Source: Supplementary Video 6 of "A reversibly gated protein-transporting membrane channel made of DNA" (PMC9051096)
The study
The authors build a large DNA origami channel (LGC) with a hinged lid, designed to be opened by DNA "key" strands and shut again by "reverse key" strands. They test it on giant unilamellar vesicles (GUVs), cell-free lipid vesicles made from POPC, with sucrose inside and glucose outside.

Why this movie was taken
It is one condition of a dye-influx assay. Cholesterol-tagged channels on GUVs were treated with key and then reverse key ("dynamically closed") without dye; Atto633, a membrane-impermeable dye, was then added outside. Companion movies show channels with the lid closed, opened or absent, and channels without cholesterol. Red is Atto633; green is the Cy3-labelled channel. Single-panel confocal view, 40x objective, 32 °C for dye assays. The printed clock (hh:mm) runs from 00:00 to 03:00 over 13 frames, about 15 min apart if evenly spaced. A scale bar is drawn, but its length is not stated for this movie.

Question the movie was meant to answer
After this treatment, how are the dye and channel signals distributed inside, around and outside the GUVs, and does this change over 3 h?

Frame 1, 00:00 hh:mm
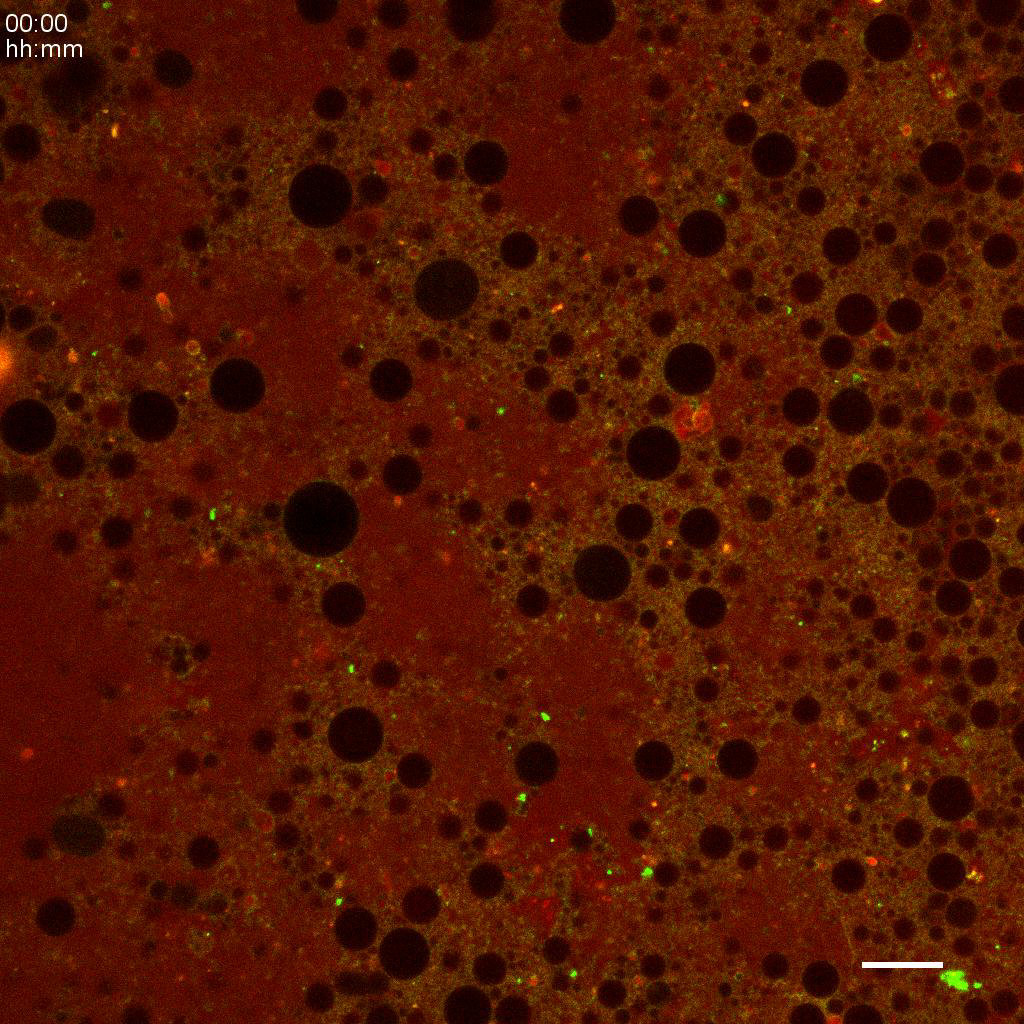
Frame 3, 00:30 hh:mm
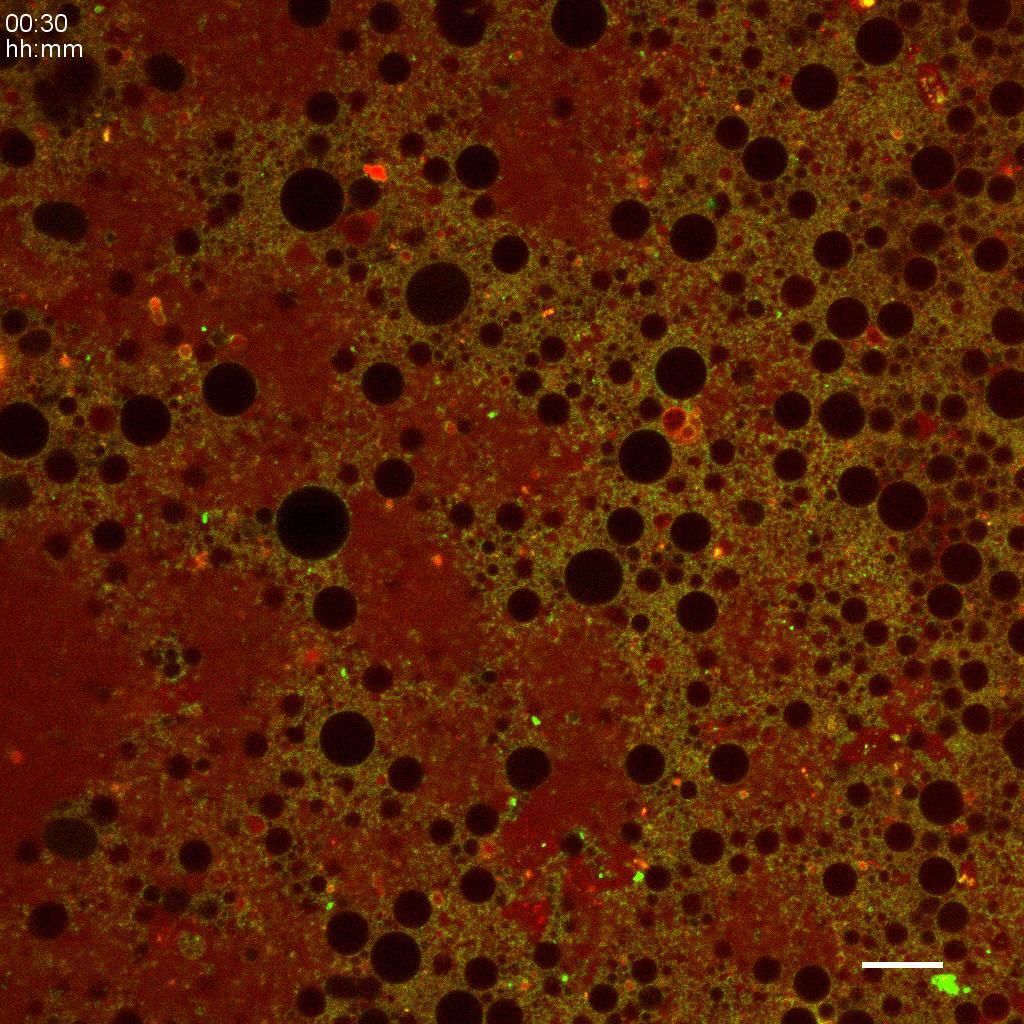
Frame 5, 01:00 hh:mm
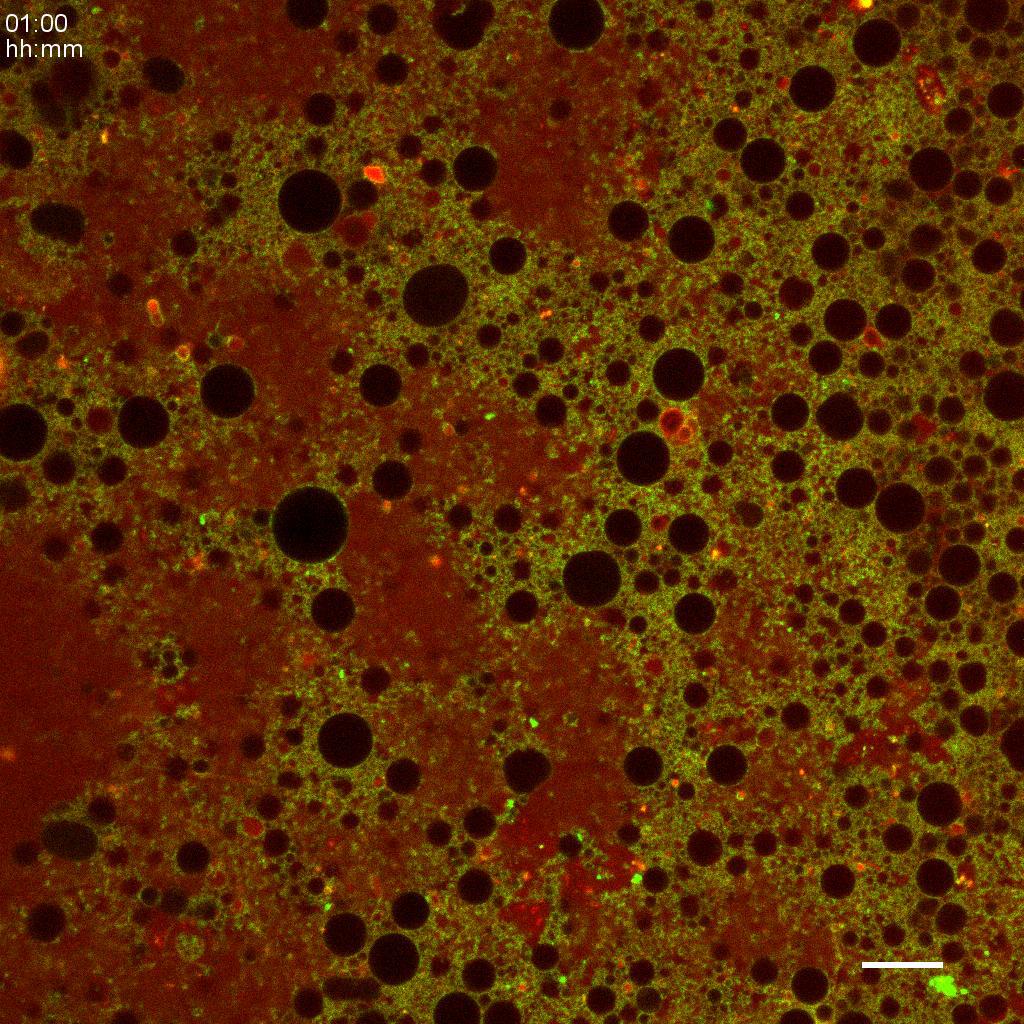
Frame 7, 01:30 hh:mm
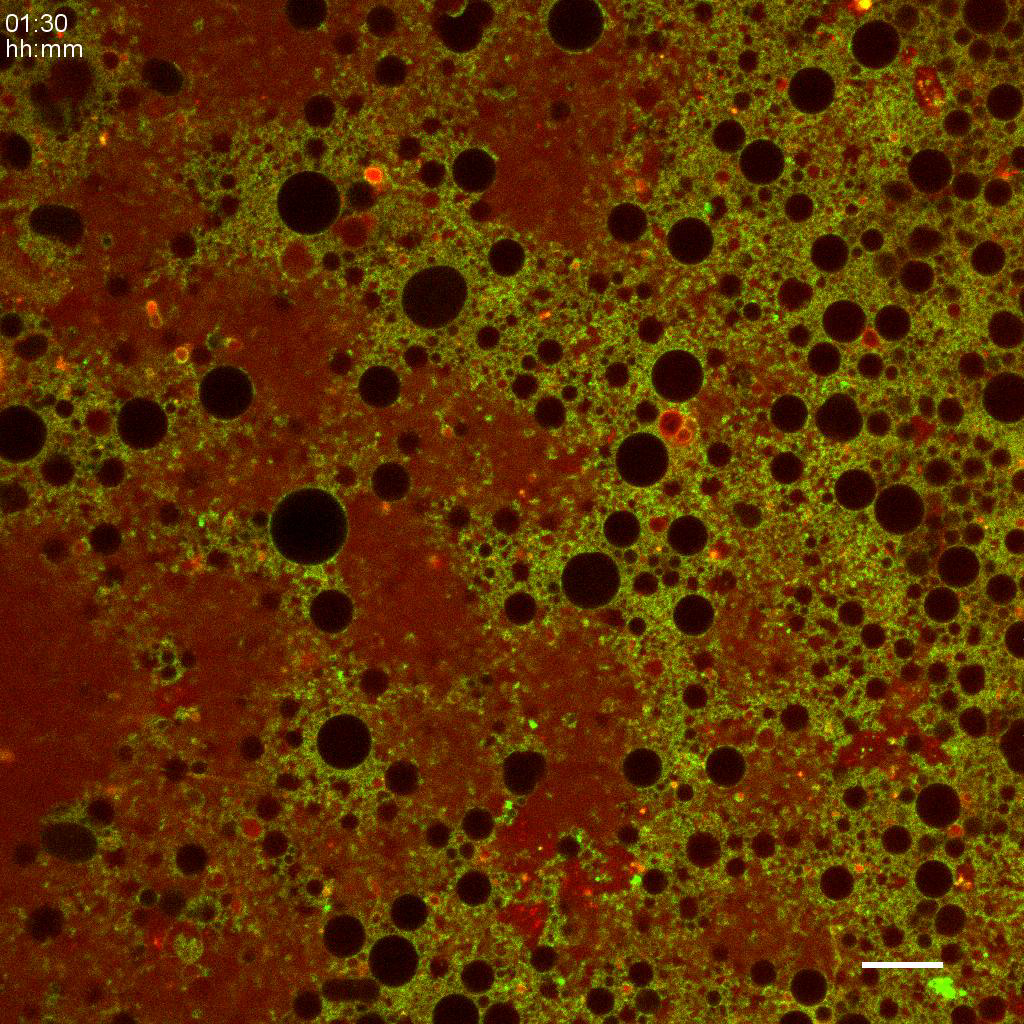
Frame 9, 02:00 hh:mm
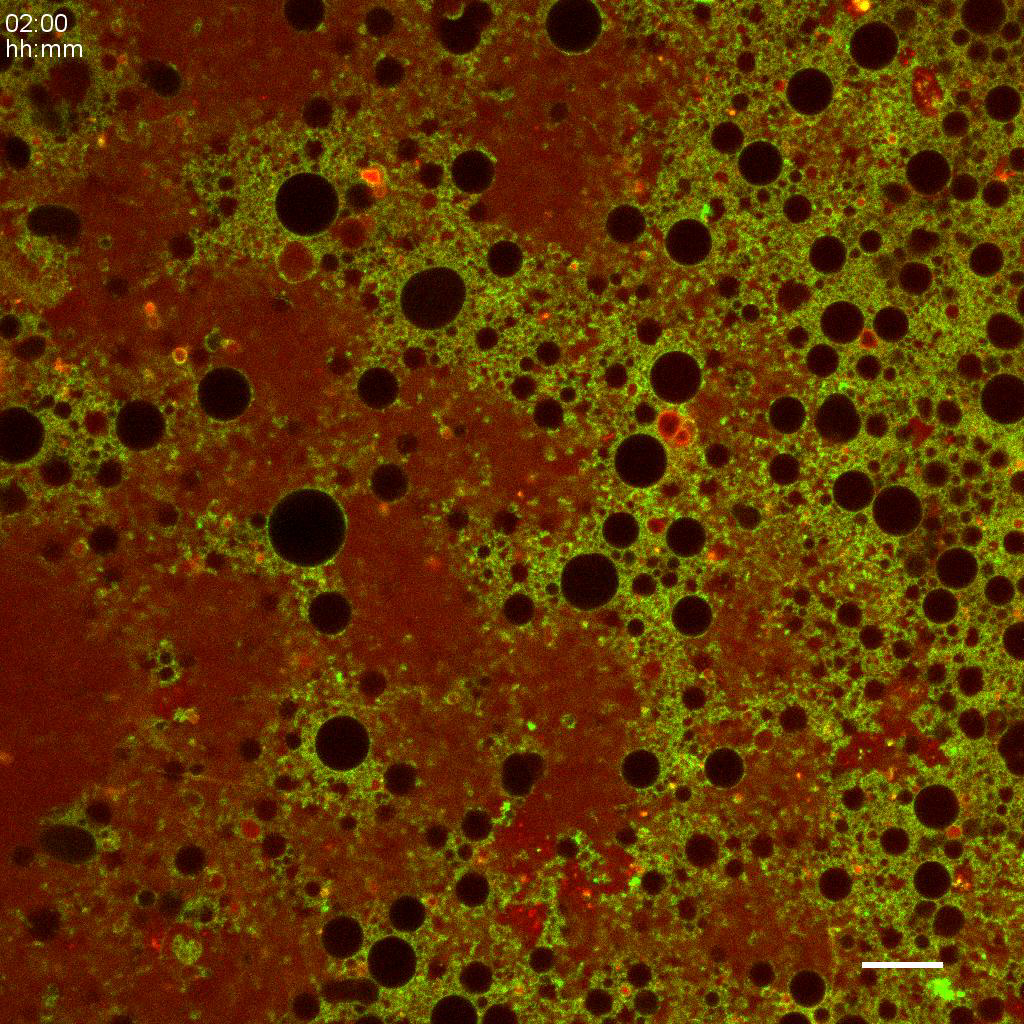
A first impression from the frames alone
The one slowly filling lumen is enclosed by a membrane that itself concentrates Atto633. Frames: this cluster has walls brighter in Atto633 than the bath, and its compartments differ. The smaller ones look pale early, while the larger one starts dark and pales steadily over 3 h (about 0.3 to 0.7 of bath in the notes). The two large vesicles next to it stay dark. Established: Atto633 is a cationic dye, so it can associate with anionic DNA or some lipid surfaces. Inference: dye accumulation and leakage may be linked. A defective or multilamellar membrane might both bind dye and pass it, or bound dye might loosen the bilayer. The leak would then be independent of the channel lid and would set the background rate of the assay. A competing optical reading is that light from the bright walls spills into the lumen as the focus changes.

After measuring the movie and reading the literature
Bright-walled cluster's slow brightening is probably optical
One small lipid cluster with unusually dye-bright walls gets brighter inside over three hours, but relative to its own walls no more than 133 dark vesicles of similar size do, so it is poor evidence that membrane-bound dye makes vesicles leak.

The decisive tests, a z-stack and bleaching of the lumen, cannot be run on this movie, so the cause of the brightening is inferred. The claim covers one cluster.

The cluster is real. From frame 2 it resolves into a larger and a smaller compartment between two big vesicles. Its walls carry more Atto633 than the bath, 1.45-fold early and 1.80-fold late. The larger lumen brightens from 94 to 135, while both big neighbours stay dark.

The description is otherwise off. The lumen starts about level with the bath and ends 1.35 times above it, not 0.3 to 0.7 of it. Free dye entering through a leak should stop at bath level. Other lumens pale too: small vesicles gain about 0.2 at the median, and 4 of 133 gained more than the cluster. A blurred large vesicle also rose, from 28 to 68, without a bright wall.

Relative to its own wall, the lumen went from 0.60 to 0.72; 133 matched vesicles went from a median of 0.48 to 0.64, putting the cluster's change at the 47th percentile. Paling is strongest in small vesicles and census radii shrink; in Videos 4 and 5 small vesicles barely change. I infer that focus shifts and light from the surroundings mixes into small lumens, most of all where walls are bright.

Several measurements go against this. The cluster's green lumen/wall ratio is flat (0.15 to 0.17), mid-movie red exceeds wall scaling by 18-37 units, its own radius did not shrink, and its absolute gain is near the top of its size class. Slow binding of dye to internal lipid remains possible. In Video 4 (closed lid) one of three dye-bright objects also brightened at its centre, 1.51 to 1.99 times bath, though it looks like an aggregate.

A leaky dye-binding wall is not supported. In Video 5 (opened lid) 16 of 78 vesicles gained more than 0.3, against 0 of 74 in Video 4; 14 of 14 listed fillers had walls no brighter than bath at the start. Bright walls are thus not needed for filling. Whether they favour it is untested, as no other vesicle here had both a verified bright wall and a dark lumen.

The paper reports no influx in this condition and uses a 0.5 threshold that the cluster, at 0.34, misses. Fig. 4 does not show it; supplementary figure pages were not viewed. Dye binding to bilayers and oil-weakened emulsion GUVs are both in print. One object cannot set the assay's background rate.

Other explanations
1. Dye binding to internal lipid in the cluster, about 25%. For: lumen exceeds bath, which free-dye influx alone cannot give; red rises more than wall scaling predicts; green ratio flat; one Video 4 bright object also brightened at its centre (1.51 to 1.99x bath, ring 1.71 to 1.83), although it looks like an aggregate. Against: ordinary lumen/wall change for its size.
2. A dye-binding wall that is itself leaky (first reader), about 10%. For: both features in one object. Against: lumen ends above bath; across vesicles under 12 px radius early wall brightness hardly predicted gain (Spearman 0.15, p = 0.054), a weak test because the only flagged wall above 1.2x bath was the drawn scale bar. In Video 5, 14 of 14 listed fillers had walls at or below 0.95x bath at frame 1, so bright walls are not needed for filling; whether they suffice is untested.
3. Bound dye loosens the bilayer, about 2%: untested.
4. Channels left open, about 3%: Video 5 fillers reach about bath level abruptly, unlike this trace; not excluded for one object.

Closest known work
Nearest: PMC3913624 (opened, passages). Same: water-soluble dyes bind lipid bilayers and can mislead; ATTO dyes included. Differs: ATTO 633 not in the passages read; no link to filling.
PMC9051096 (source, opened): same movie, reports no influx.
PMC10919074 (opened, passages): oil residue weakens inverted-emulsion GUVs; electroporation, no bound dye.
PMC5036142 (opened, passages): Atto 633 influx through DNA pores in GUVs, with a no-pore control showing none; no dye-bright walls in the passages read.
Left as new: only the description of one dye-bright cluster in this movie.

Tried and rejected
Bath-referenced fill as evidence of leak: rejected, because small dark vesicles pale too and the cluster exceeds bath. Wall brightness as predictor: untestable at high brightness here; the one hit was the scale bar. Vesicle at x 295, y 313 as a filler without a bright wall: already red when it came into focus. Video 5 bright clusters: solid blobs with no dark lumen. Positive control: in Video 5, 16 of 78 vesicles gained more than 0.3, versus 0 of 74 in Video 4. Correction to my first draft: I called Video 4 bright objects steady; of 4 detected, 1 is the scale bar, 2 changed little (1.81 to 1.95, 2.01 to 2.00) and 1 brightened at its centre (1.51 to 1.99). Blobs below 7 px radius were not used.

